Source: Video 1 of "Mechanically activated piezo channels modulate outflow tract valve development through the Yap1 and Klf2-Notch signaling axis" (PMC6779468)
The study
The authors image the hearts of living zebrafish embryos to ask how mechanical forces and mechanosensitive pathways act while the outflow tract valve forms. They alter blood flow or genes and examine valve shape and signalling reporters.

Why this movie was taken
To alter heart contraction and flow, embryos were injected at the one-cell stage with a morpholino against tnnt2a (troponin T2a, needed for heart contraction). It was diluted 40 times from the dose used to stop the heart, so that the knockdown is partial and its strength varies between embryos. Injected embryos were sorted by heart function into two groups; this movie shows a typical group 1 embryo, and Video 2 a group 2 embryo. It is a single-panel bright-field video with no fluorescent marker; colours are those of the tissue and the lighting. The related analyses were done at 72 hpf, but the age of this embryo is not stated, nor are the frame rate, scale or orientation.

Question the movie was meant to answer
What is heart function like in this injected embryo: is there contraction, and if so, at what rate and how regular?

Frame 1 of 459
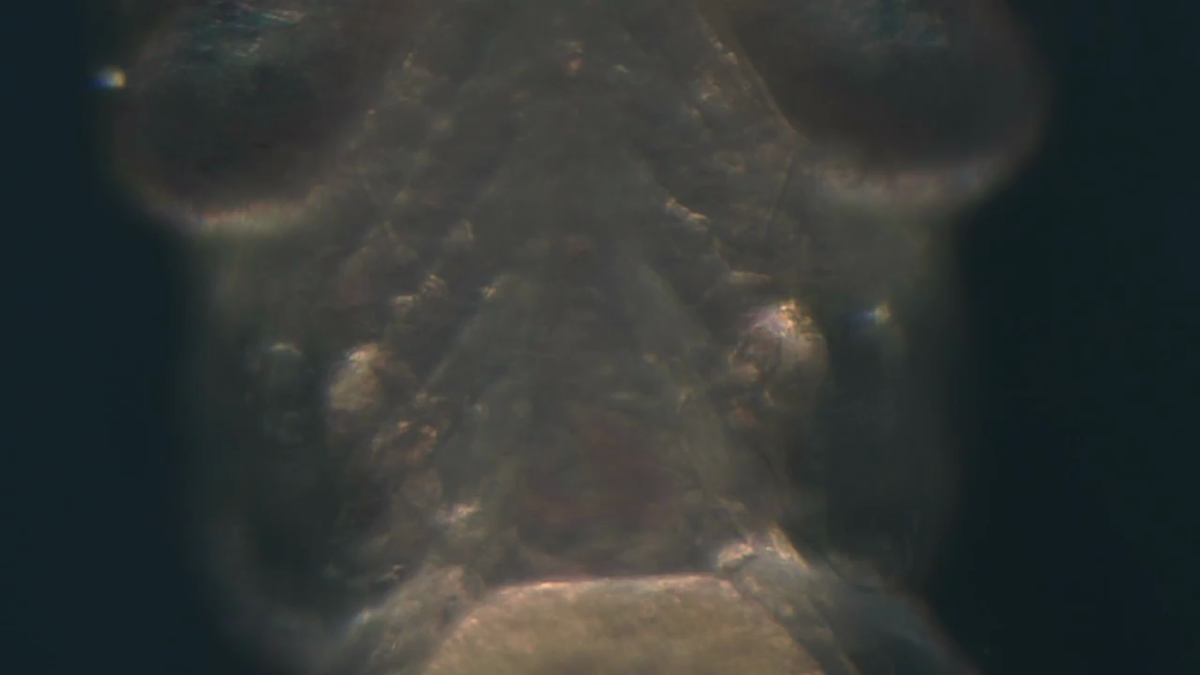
We are looking at the heart of a living zebrafish embryo, probably in ventral view, lying on the midline behind the eyes and against the front of the yolk. Normally, pacemaker cells at the venous inflow trigger each beat. The atrium contracts first and fills the ventricle, which then ejects blood through the outflow tract toward the gill arches, while valves limit backflow. In each cardiomyocyte, calcium binding to troponin lets myosin pull on actin. Troponin T anchors the troponin complex to the thin filament, so losing tnnt2a uncouples excitation from force. Full knockdown is known to silence the heart. This diluted morpholino should leave some troponin T, and the test is how much beating, at what rate and how regularly, that residue supports. The beat in turn sets the flow and stretch felt by the developing outflow valve.

At this instant, blood occupies the heart region: haemoglobin tints two diffuse patches just ahead of the yolk, probably parts of the chambers, although their walls are too faint to assign atrium and ventricle. Red cells have therefore formed and lie within or around the heart, but pooled blood could look the same as pumped blood. One frame cannot show contraction; cyclic changes in these patches would.

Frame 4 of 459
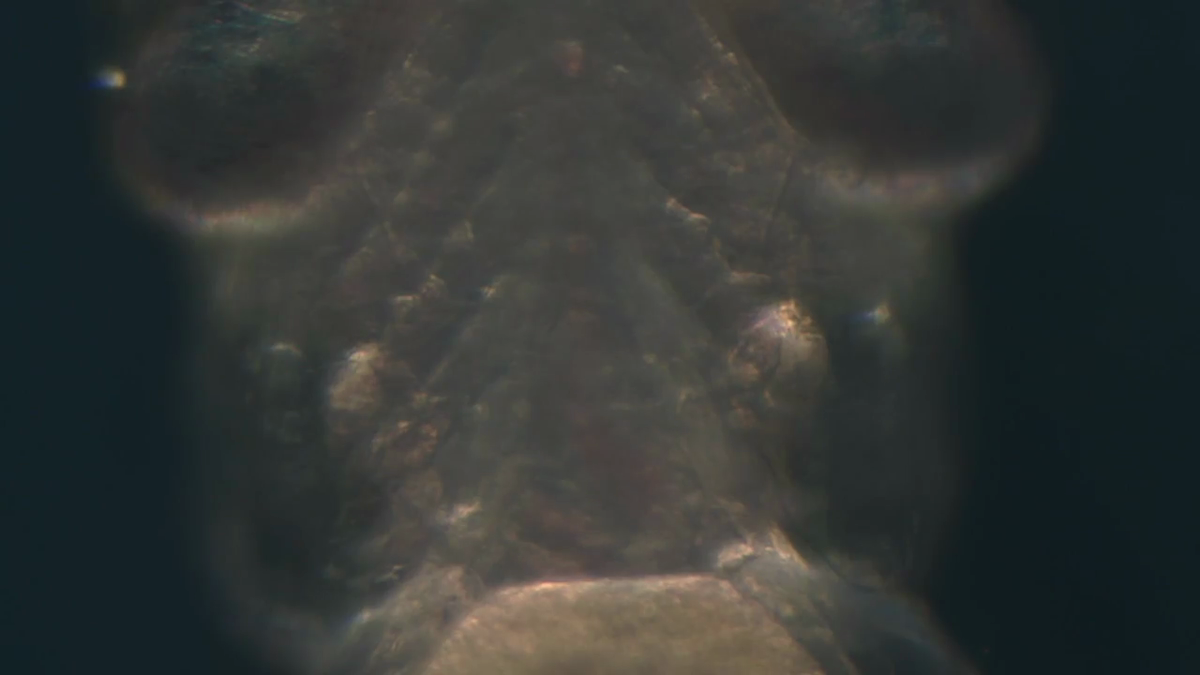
The heart is beating: blood crosses from one chamber to the other within this interval. It leaves the patch beside the yolk and concentrates in the oblique patch next to it, which reaches farther forward and is deepest in tint at frame 2. This second patch then begins to fade, and by now has lost roughly half its tint, while a trace of haemoglobin colour returns beside the yolk. This alternation is best explained by an atrium emptying into a ventricle, then starting to refill as the ventricle ejects, so I would now provisionally call the yolk-side patch atrium and the oblique one ventricle. Passive pooling, left open earlier, no longer fits.

Enough troponin T probably remains to couple calcium to force in both chambers, with conduction delaying the ventricle behind the atrium. The walls are still indistinct, so contraction is inferred from blood displacement. As the ventricle fades, a faint blood tint appears along the midline ahead of it, a hint that ejected blood is reaching the outflow vessels. Only part of a cycle has been seen, so neither rate nor regularity can be judged.

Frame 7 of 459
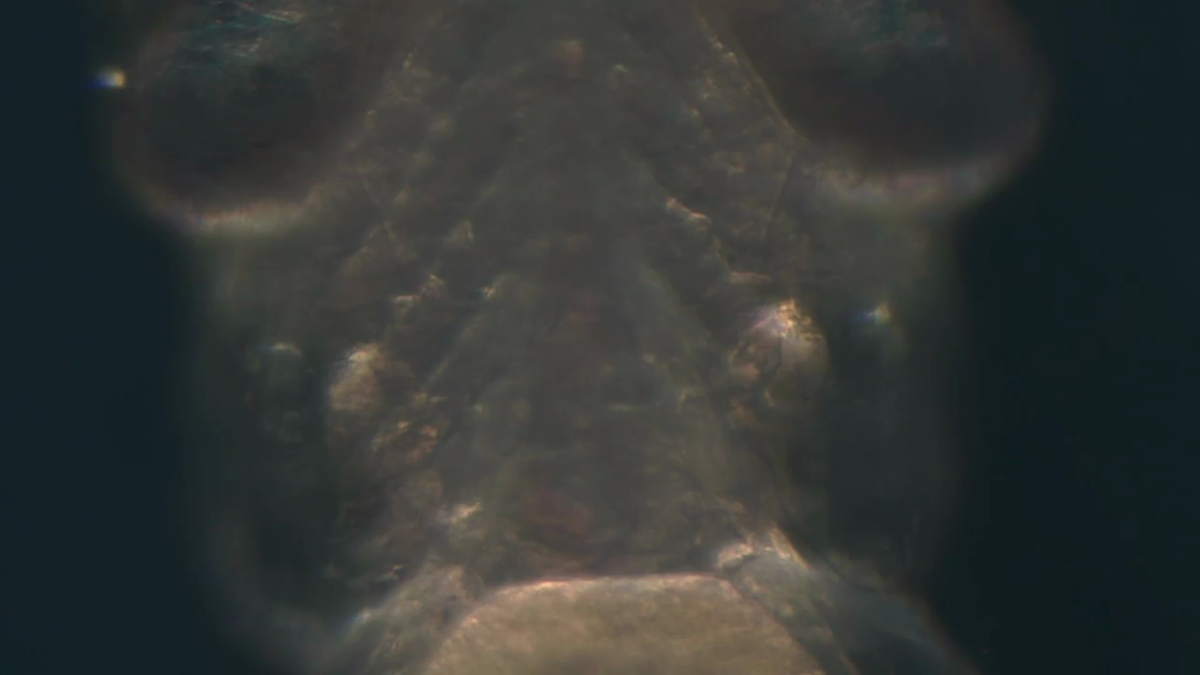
The heart is finishing ventricular ejection while the atrium refills. The ventricle, already fading three frames ago, loses nearly all its remaining haemoglobin colour, as the atrium beside the yolk gathers into a compact, deeper-tinted pool. The chambers remain in opposite phase, supporting the atrium and ventricle assignments.

Residual troponin T therefore probably lets ventricular myosin build enough force to clear most of the visible blood, while the relaxed atrium takes in venous return. The narrow midline tract ahead of the ventricle is most tinted at frame 6, about four frames after the ventricle was fullest, and a spot farther forward deepens as the tract begins to fade. This order, ventricle then tract then spot, is what blood passing forward through the outflow tract would give, probably into the ventral aorta. Some atrial filling could still be backflow through an atrioventricular canal that closes poorly; individual red cells are not resolved, so their direction cannot be followed. Rate and regularity need more beats.

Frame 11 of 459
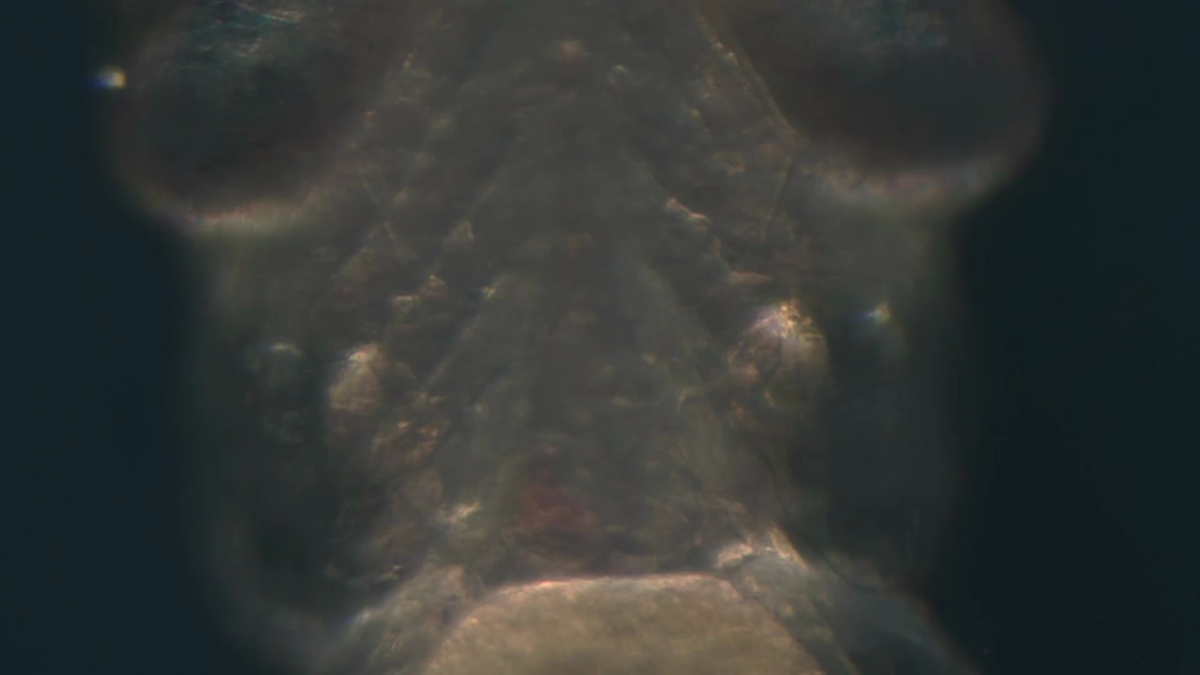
The atrium continues filling in diastole while the ventricle stays almost empty of visible blood. The haemoglobin tint beside the yolk deepens and broadens through frame 10; it seems to stop there only because frame 11 repeats the same image, so this does not show that the atrium is full. Because the ventricle had already paled before most of this gain, venous return is now a better explanation than atrioventricular backflow, although a small leak would escape notice.

Late in the interval, a small tinted spot appears at the atrium's forward tip. It may be blood reaching the atrioventricular canal, but the ventricle has not visibly refilled, so I would not call this atrial contraction. The midline tract ahead of the ventricle returns to its pale state within a frame, and the spot beyond it fades more slowly, as expected if ejected blood has moved on and outflow has paused.

Atrial filling has now lasted most of eight frames. The next atrial emptying will give a first beat interval, in frames only.

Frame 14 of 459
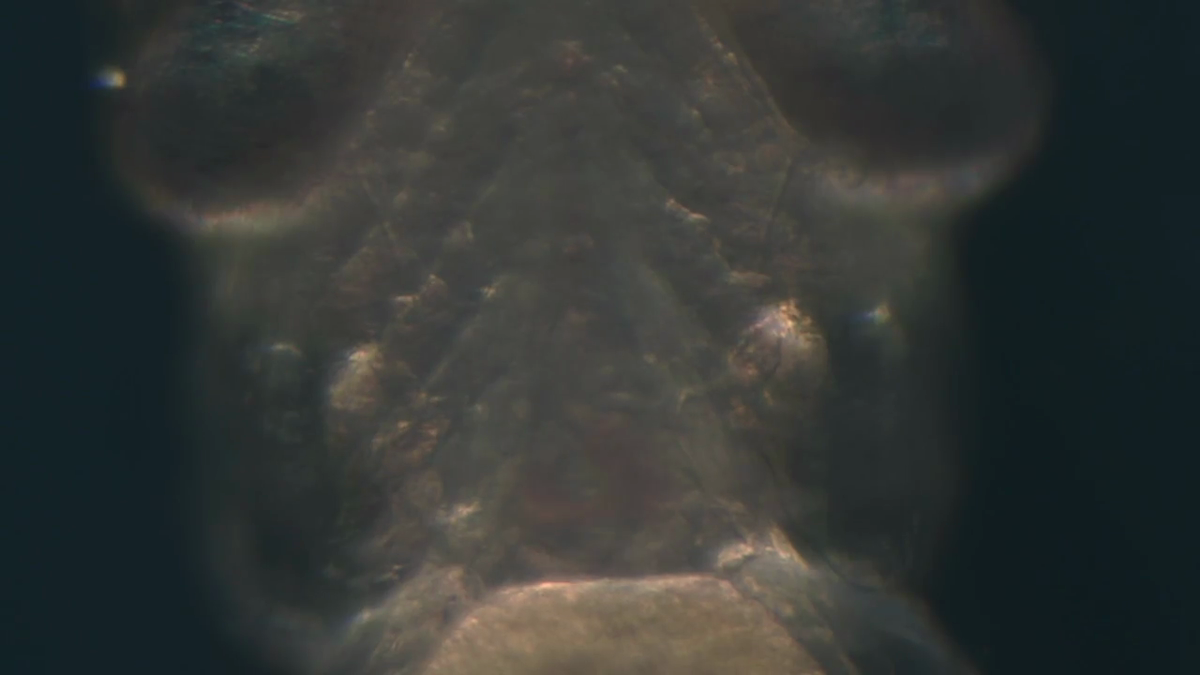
The atrium now contracts and drives blood into the relaxed ventricle, starting a second visible beat. It is fullest at frames 12 and 13, then loses about half of its blood tint within a single frame. Over the same step tint appears across the previously pale ventricle, after a slight gain in the frame or two before, as expected for forward transfer through the atrioventricular canal. The weak tint in both places probably reflects blood spread out and blurred in mid-transfer.

The abrupt emptying after slow filling suggests near-synchronous activation, with enough residual troponin T for brisk atrial shortening. Filling slows just before this beat, but too briefly to tell whether the pacemaker or venous return sets the timing. The spot at the atrium's forward tip persisted until this contraction, so it was probably part of the filled atrium or canal.

Frame 1 showed a similar two-patch phase, giving a first beat interval of roughly 13 frames. One interval still says nothing about regularity.

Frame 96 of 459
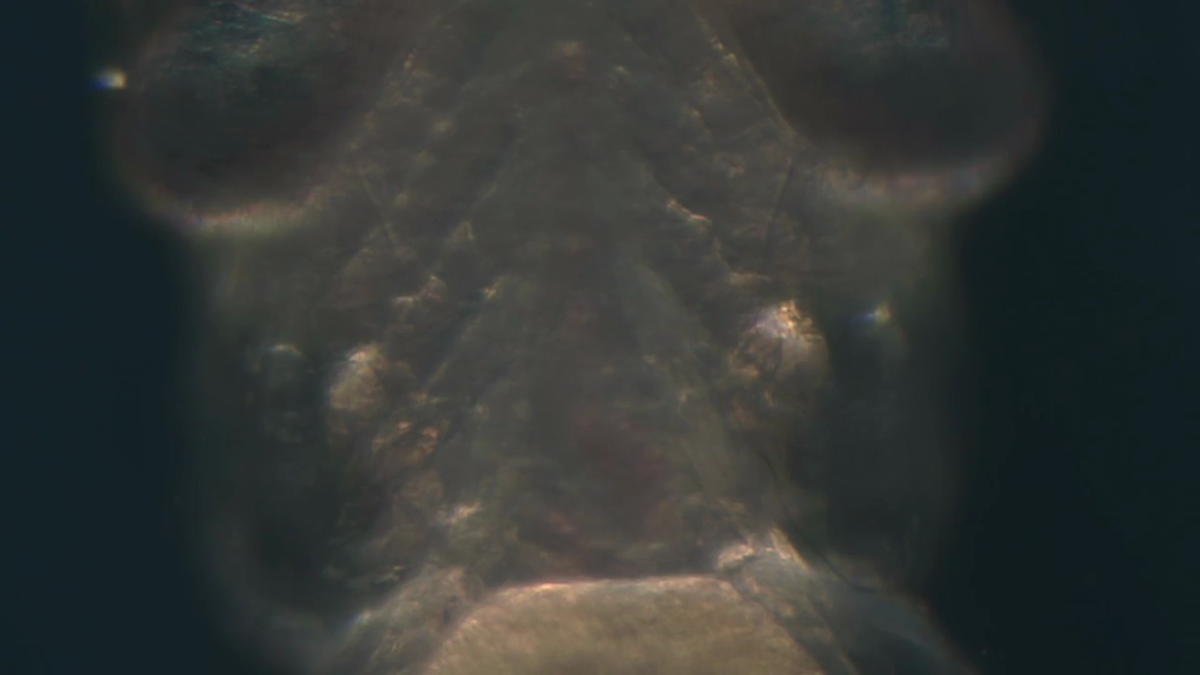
The heart keeps beating in the same two-chamber order, and the ventricle is now partway through ejection. Over the latest cycle the ventricle pales, and the atrium fills gradually and holds its blood. It then empties within two frames into the ventricle, which fades again as a trace of tint returns beside the yolk. Fast atrial emptying and slower refilling match the earlier beat, so force and atrioventricular conduction appear sustained.

Similar ventricular phases recur 13 frames apart, repeating the first interval. The latest atrial emptying also comes about 78 frames after the one at frame 14, which fits six such beats. This supports a steady pacemaker, though an irregular beat in between could be missed, and beats per minute remain unknown.

While the ventricle clears, faint tint reappears along the midline ahead of it and then fades, supporting pulsatile outflow. Residual troponin T thus probably preserves coordinated pumping and cyclic flow at the developing outflow valve, but normal contractile strength cannot be inferred without a control.

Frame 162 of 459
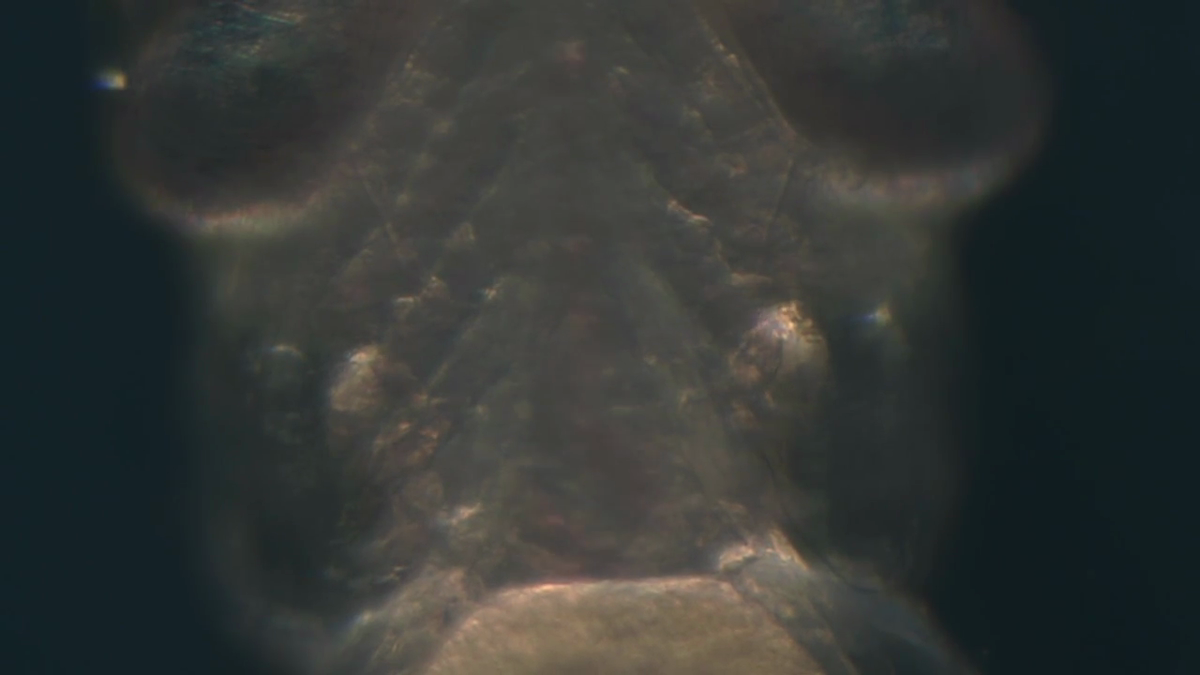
The heart sustains the same coordinated pumping, with no sign that its output is weakening. In the latest cycle the atrium fills rapidly as the ventricle clears, then more slowly until it is full. A faint tint enters the ventricle while the atrium is still full, and within three frames the atrium loses nearly all its visible blood. The ventricle is now ejecting and has already lost more than half of its tint.

This atrial emptying comes about 66 frames after the last one followed, consistent with five beats of roughly 13 frames, and about 13 frames after the one before it. The ventricle looks somewhat fuller 13 frames before the current frame, but that frame repeats the image before it, so the mismatch is no evidence of a shorter beat.

The midline tract and the spot ahead of it tint again as ejection begins, having been pale while the atrium was full, strengthening the case for pulsatile outflow. Residual troponin T therefore probably supports repeated forward pumping, although small valve leaks remain undetectable.

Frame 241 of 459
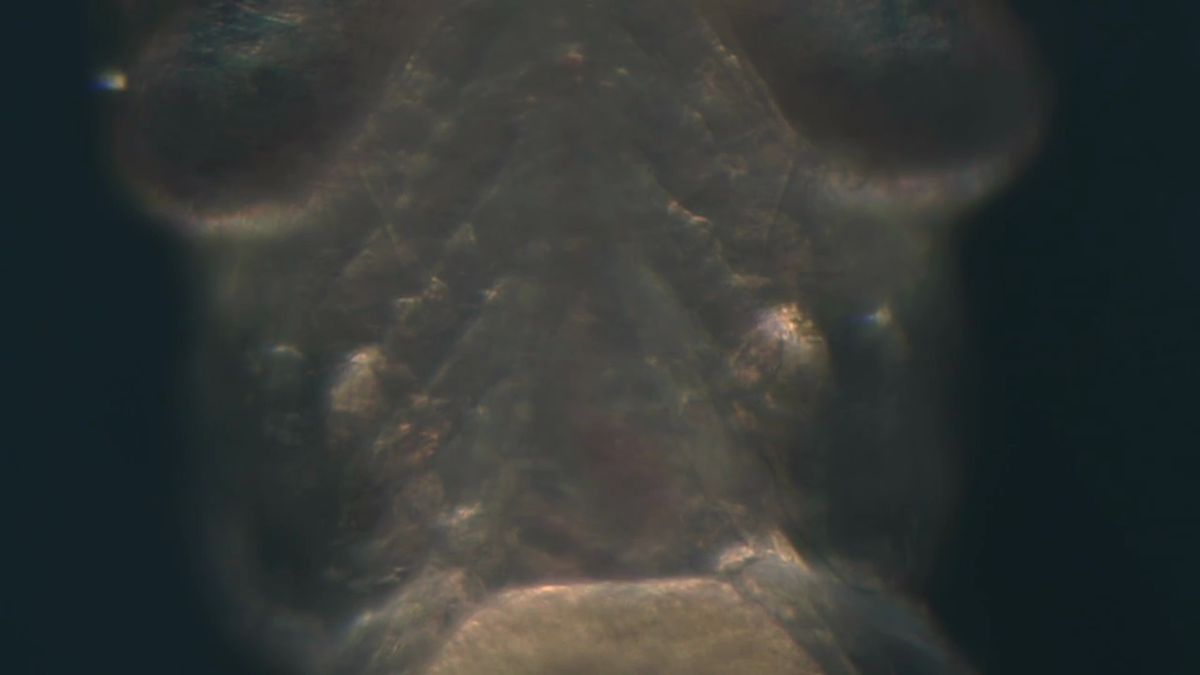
The heart keeps up the same coordinated pumping, and at this moment the ventricle is beginning to eject. In the latest cycle the atrium fills mostly over about five frames as the ventricle stays pale, then loses most of its haemoglobin tint within two or three frames while the ventricle fills. Chamber filling looks as strong as before, so residual troponin T probably sustains contraction without visible fatigue.

This atrial emptying follows the last one reported by about 79 frames, or six beats slightly longer than 13 frames. The ventricle now holds slightly more blood than it did 13 frames ago, as a steady beat slightly longer than 13 frames would give; repeated images in the file add offsets of about this size. No pause or dropped beat appears in this cycle.

The midline spot brightens while the ventricle is still filling, so on its own it is not a clean sign of outflow. The tract between ventricle and spot is a better one: it stays pale through filling and begins to tint only now, as the ventricle starts to empty, so blood is probably entering the outflow tract.

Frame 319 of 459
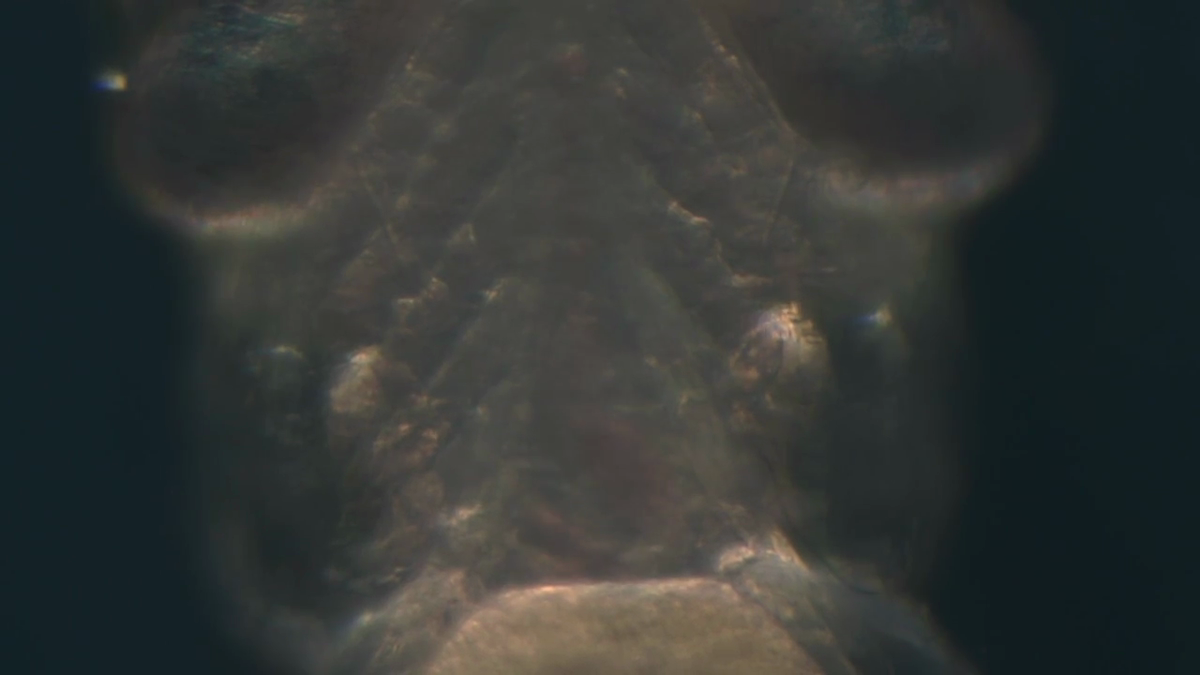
The heart is still pumping in the same atrium-then-ventricle sequence, and the ventricle is now about a third of the way through ejection. In the latest cycle the ventricle clears as blood returns to the atrium. The atrium fills mostly over about five frames and briefly holds its load, then loses most of its visible blood within two frames as the ventricle fills. The ventricle is now paling, the midline tract ahead of it is gaining tint, and a faint streak beside the yolk suggests that atrial refilling has begun. Residual troponin T therefore probably still supports force in both chambers, without visible weakening.

This atrial emptying falls about 78 frames after the last one reported, fitting six beats of 13 frames. The ventricle is at nearly the same stage as at frame 241, as expected for six whole beats in between, so a steady rhythm at or slightly above 13 frames per beat still fits. The sampled cycles thus support a nearly regular rhythm, although beats between them could differ, and beats per minute remain unknown.

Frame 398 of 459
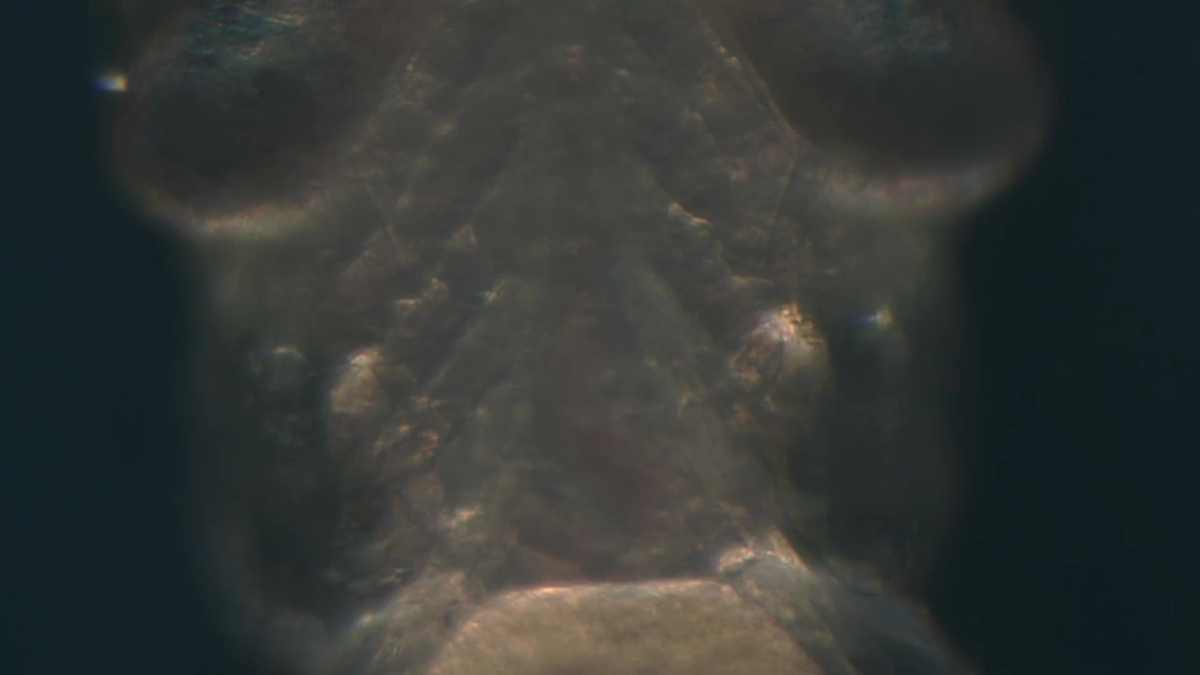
The heart keeps the same atrium-then-ventricle pumping, with no visible weakening, and the ventricle is now partway through ejection. In the latest cycle, the atrium refills mostly over about five frames as the ventricle clears, then holds its blood. A faint tint enters the ventricle while the atrium is still full, which could be passive filling before contraction. The atrium then loses most of its tint in about one frame and the ventricle gains it. Residual troponin T therefore probably still supports brisk force and intact atrioventricular conduction.

Atrial emptyings from frame 14 to about 395 span roughly 381 frames, or 29 beats averaging about 13.1 frames if none were missed. A rhythm slightly slower than one beat per 13 frames fits this long run, with sampling explaining the small offsets. The unsampled beats and the rate per minute remain unknown.

The midline tract and spot are pale while the atrium is full and tint as the ventricle begins to empty, compatible with pulsatile outflow; tissue movement may still contribute to the spot.

